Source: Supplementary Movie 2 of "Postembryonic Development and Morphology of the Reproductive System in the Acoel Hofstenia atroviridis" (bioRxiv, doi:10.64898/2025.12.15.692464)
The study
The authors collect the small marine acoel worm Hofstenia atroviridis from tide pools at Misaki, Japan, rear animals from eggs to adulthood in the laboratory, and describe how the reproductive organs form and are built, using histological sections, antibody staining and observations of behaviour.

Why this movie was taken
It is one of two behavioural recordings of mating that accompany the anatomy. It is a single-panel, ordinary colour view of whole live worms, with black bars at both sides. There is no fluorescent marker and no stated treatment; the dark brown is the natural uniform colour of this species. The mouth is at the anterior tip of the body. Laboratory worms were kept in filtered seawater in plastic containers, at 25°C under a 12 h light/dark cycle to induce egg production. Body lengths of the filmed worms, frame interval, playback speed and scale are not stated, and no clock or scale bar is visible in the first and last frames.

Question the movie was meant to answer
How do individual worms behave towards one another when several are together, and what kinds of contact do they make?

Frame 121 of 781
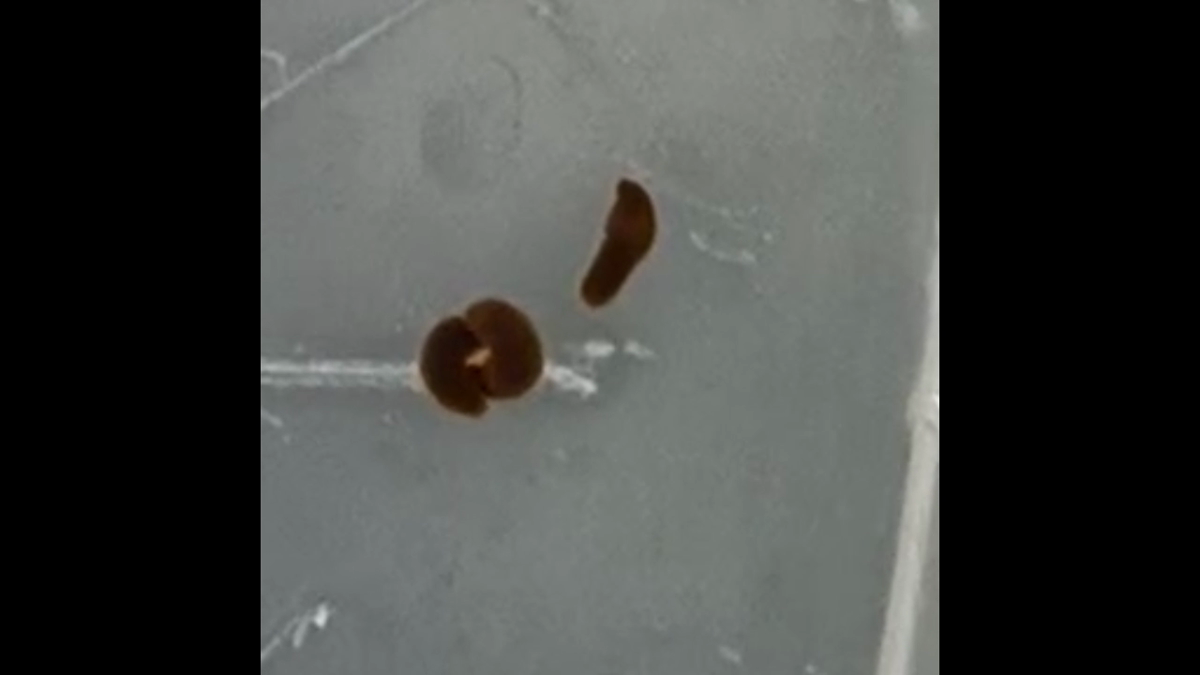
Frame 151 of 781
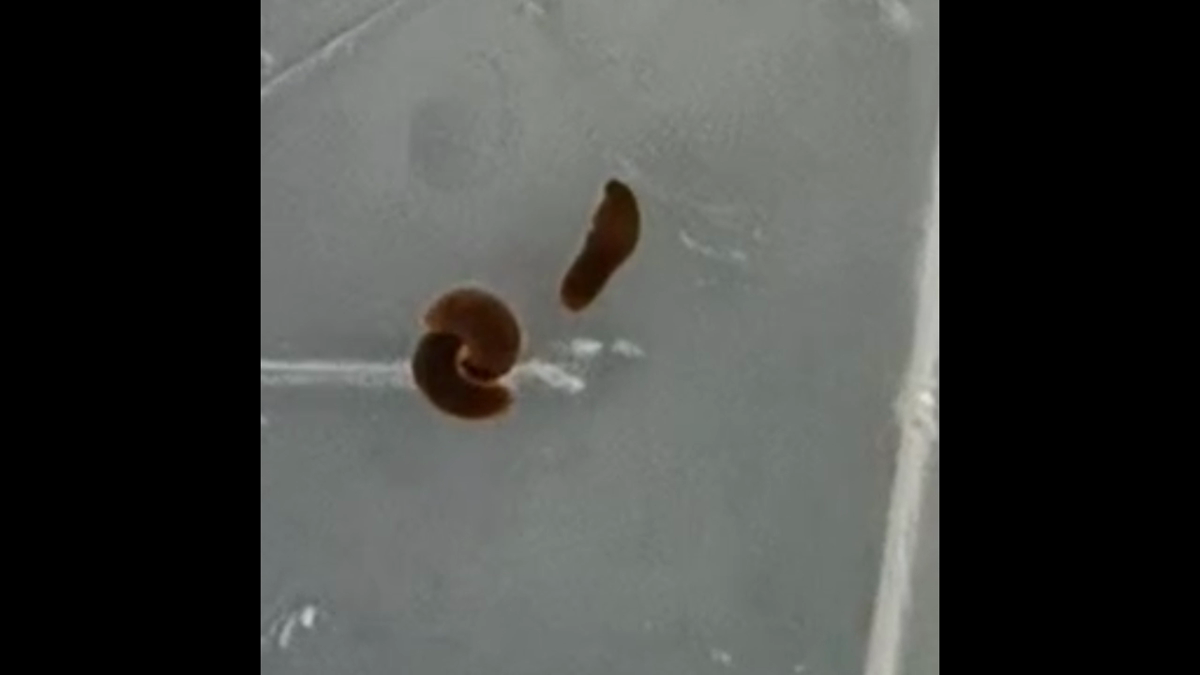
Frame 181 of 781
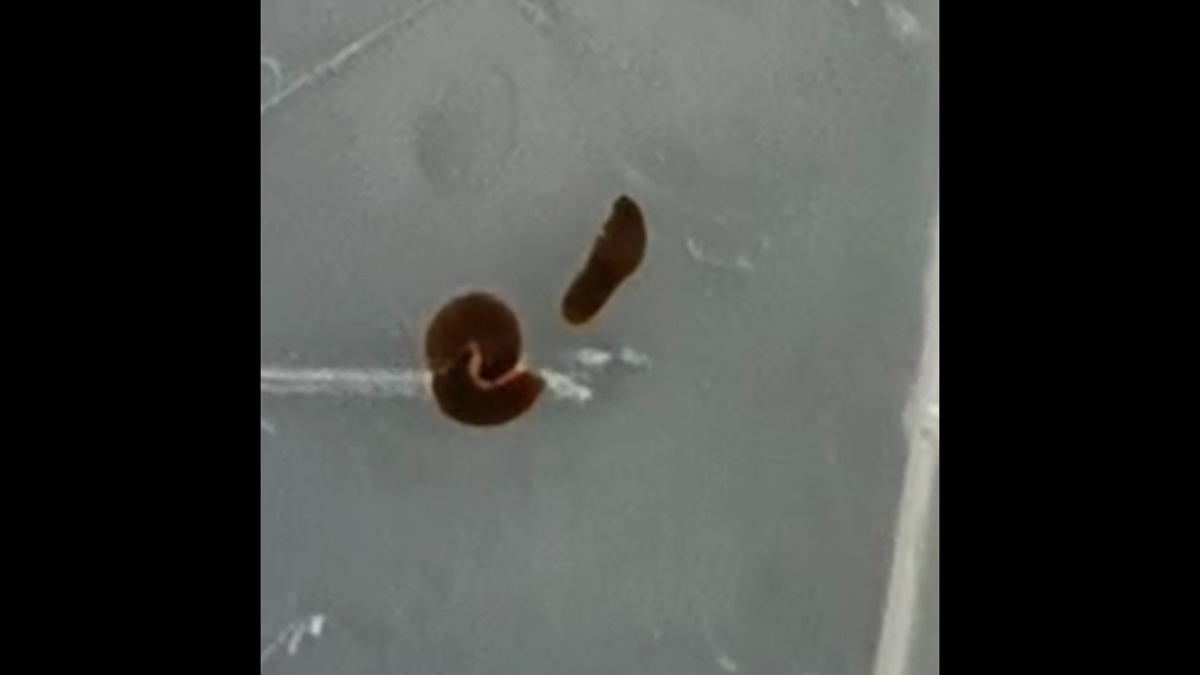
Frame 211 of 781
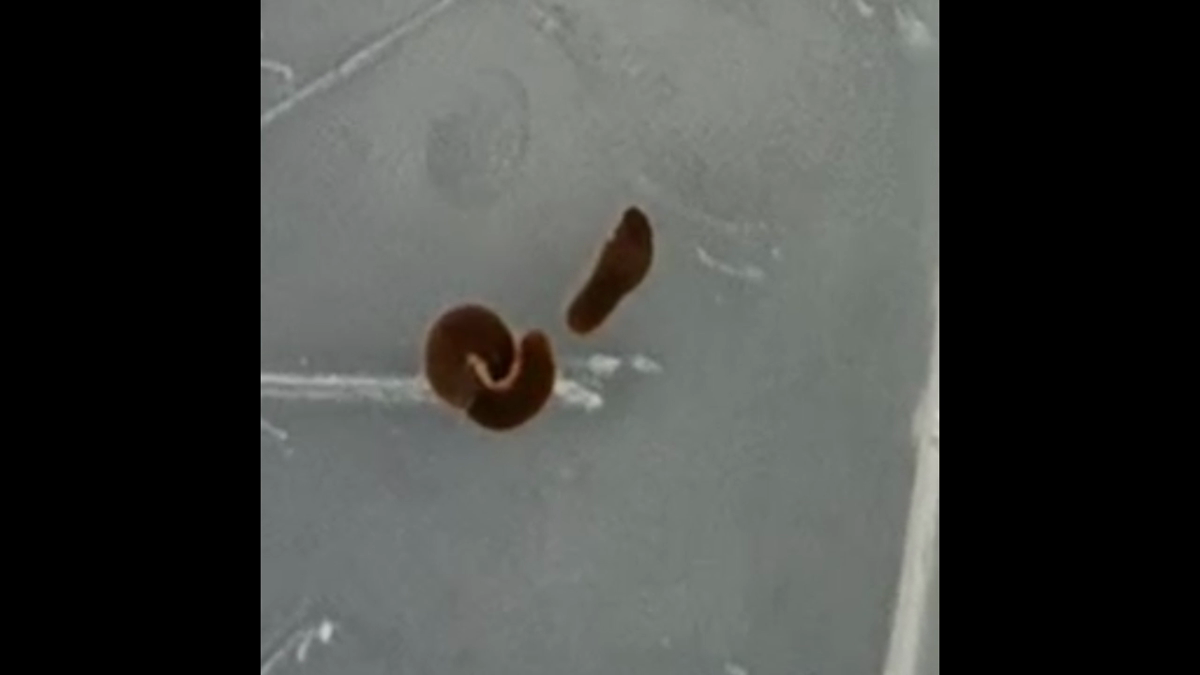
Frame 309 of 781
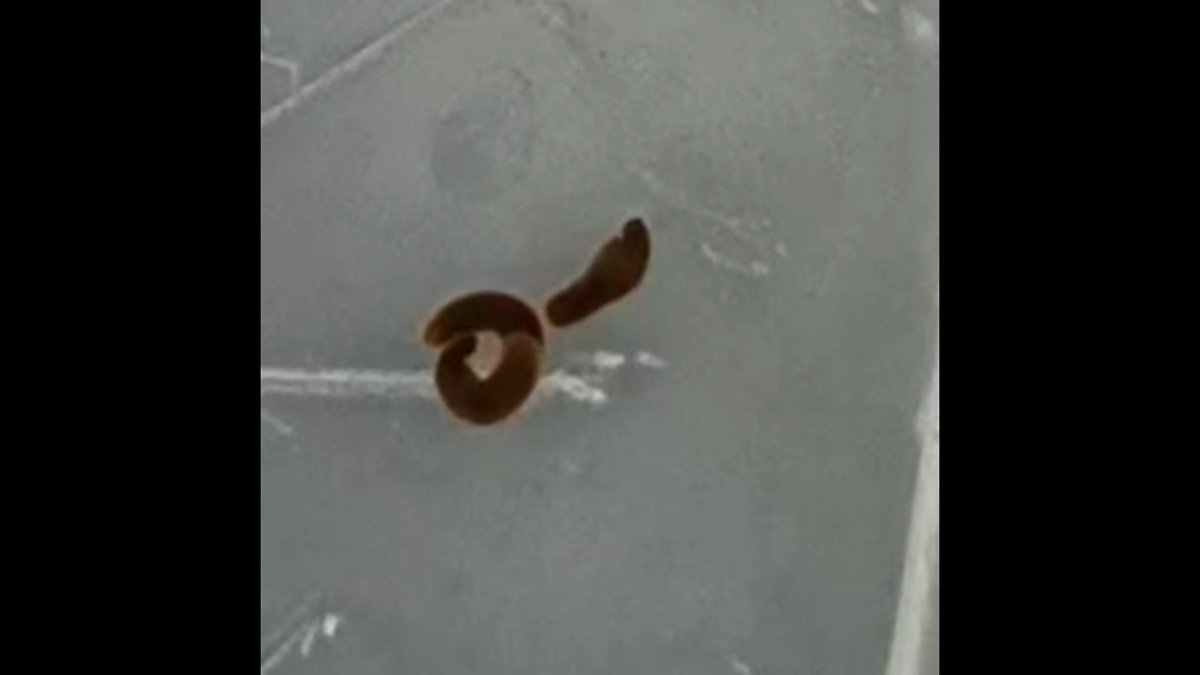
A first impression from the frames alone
The two heads loosen one after the other, each on the side facing the newcomer. The folding worm's head lifts at about 179-268 while the partner's head stays flush. At 357-379 the roles are reversed. Both lifts occur on the side of the ring towards the third worm. The partner's head passed a similar position at about 67-112, when the third worm was farther away, and stayed flush. Two readings compete: each head may sense a close neighbour and release its hold, or ring members may take turns holding and releasing. If the first is true, a newcomer could loosen a mating ring before it strikes. One event per worm cannot separate these from chance.

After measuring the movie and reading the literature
Mating worms loosen heads regardless of newcomer's direction
In one turning ring of two mating acoel worms the heads did loosen one after the other, but the first began loosening while pointing away from a third worm, the second loosened only after that worm had reached its neck, and a head also loosened in a second ring with no worm close by.

The decisive tests, isolated pairs and a worm placed at chosen bearings, cannot be run on these movies. Cause is therefore untested. What can be checked is direction and timing in two rings.

Hofstenia atroviridis adults mate nose to tail in a ring. The first reader saw the heads loosen in turn, each facing a third worm. The order is real in this one ring. The dark worm's gap deepened from 11 px to 20 px at frames 131-170 and 28 px (up to 45) at 171-205, then closed to about 5 px. The pale worm's head stayed flush, opened at about frames 355-363, and reached 30-38 px by 371-381. I first put that start at 343; a threshold test showed that value was inflated.

The direction fails. The ring turns about once by frame 343, so a loose head is carried past every bearing. The dark head was already 9-17 px off while 102-180 degrees from the newcomer, and passed 15 px about 90 degrees off. It was still raised at 271-310, 81-140 degrees away. Of three passes by the newcomer's bearing, one had a deep gap. In the most telling pass, at about 297-333, the pale head went by with the newcomer only 4-16 px away and stayed flush. Distant sensing predicts the opposite.

Some measurements lean the other way. The dark head's maximum is on the newcomer's side, and the pale lift is 24-42 degrees from it. But by frame 345 the newcomer was against the pale worm's neck, 10-15 frames before that head opened. Touch, pushing and ordinary release all fit this single event.

Movie S1 adds one ring. Its only bystander in view stayed about 225 px away at 20-27 degrees, yet a head released at frames 769-830, up to 44 px, at 235-250 degrees. Fig. 5A shows this release with semen on the partner. A near neighbour is not required. One 15 px gap in S1 did point at the bystander (frame 616), among others at many bearings.

So, with three clear lifts in two rings, the best reading is ordinary probing and release in a turning ring (about 65% for the first lift, inferred). Distant sensing is about 7%. One exchange cannot establish turn-taking. The paper already describes probing and disengaging, and says newcomers do not try to force rings apart. The sea slug Elysia timida likewise alternates head-to-tail circling with injection attempts. What remains is a 20% possibility that touch prompts release, from one event.

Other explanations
(a) A head senses a worm at a distance and lets go: about 7%. For: dark maximum on the newcomer's side; pale lift within 24-42 degrees. Against: deep gap in only 1 of 3 passes; the pale head stayed flush with the newcomer 4-16 px off (f297-333); dark onset about 90 degrees off; S1 lift with none near.
(b) Partners take turns: about 15%. For: one head is flush while the other is off (2 lifts, 1 exchange). Against: one exchange cannot show regularity; in S1 overlap prevents the test.
(c) Newcomer's touch or push lifts the pale head only: about 40% for that lift. For: bodies merge at the main cut-off from f345, gap 1-4 px, some 10-15 frames before the head opens. Against: one event; S1 release without contact; the paper's legend says newcomers do not try to force a ring apart.
(d) Artefact: under 3% for the lifts themselves. Threshold bias did shift my first estimate of the pale onset, now corrected.

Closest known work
Source preprint 10.64898/2025.12.15.692464 (opened): same species, ring, probing and head release; does not score bearing or order.
PMC1934903, Elysia timida (opened by keyword): nearest published parallel. A head-to-tail hermaphrodite pair alternates counter-clockwise circling with hypodermic transfer attempts, 1 to 34 times. Same: circling pair with repeated attempts. Differs: sea slug; no third animal in the passages read.
PMC13004597, Hofstenia miamia (opened by keyword): same genus, anterior penis, hypodermic injection, one failed insemination seen; no ring or third worm in the passages returned.
PMC11948766 (abstract only): Macrostomum suck behaviour; not a neighbour effect.
Left as new: only a per-frame description of two rings. Five searches found no neighbour effect on a ring.

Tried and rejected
One fixed cut-off merged newcomer and ring from f345; stepped cut-offs fixed that but inflated the pale gap, found by the threshold test and corrected. Radius profile and whole-ring solidity were too blunt. Drift as cause of the closing gap: rejected. Part of the gap's fall at f191-211 is the dark head swinging toward the newcomer, so gap and lift are not independent and their correlation was not used. S1 gaps of 10-19 px at many bearings (for example 219, 285, 113, 28, 89 and 229 degrees) show no clustering but include overlapping bodies, so I did not count them as lifts.

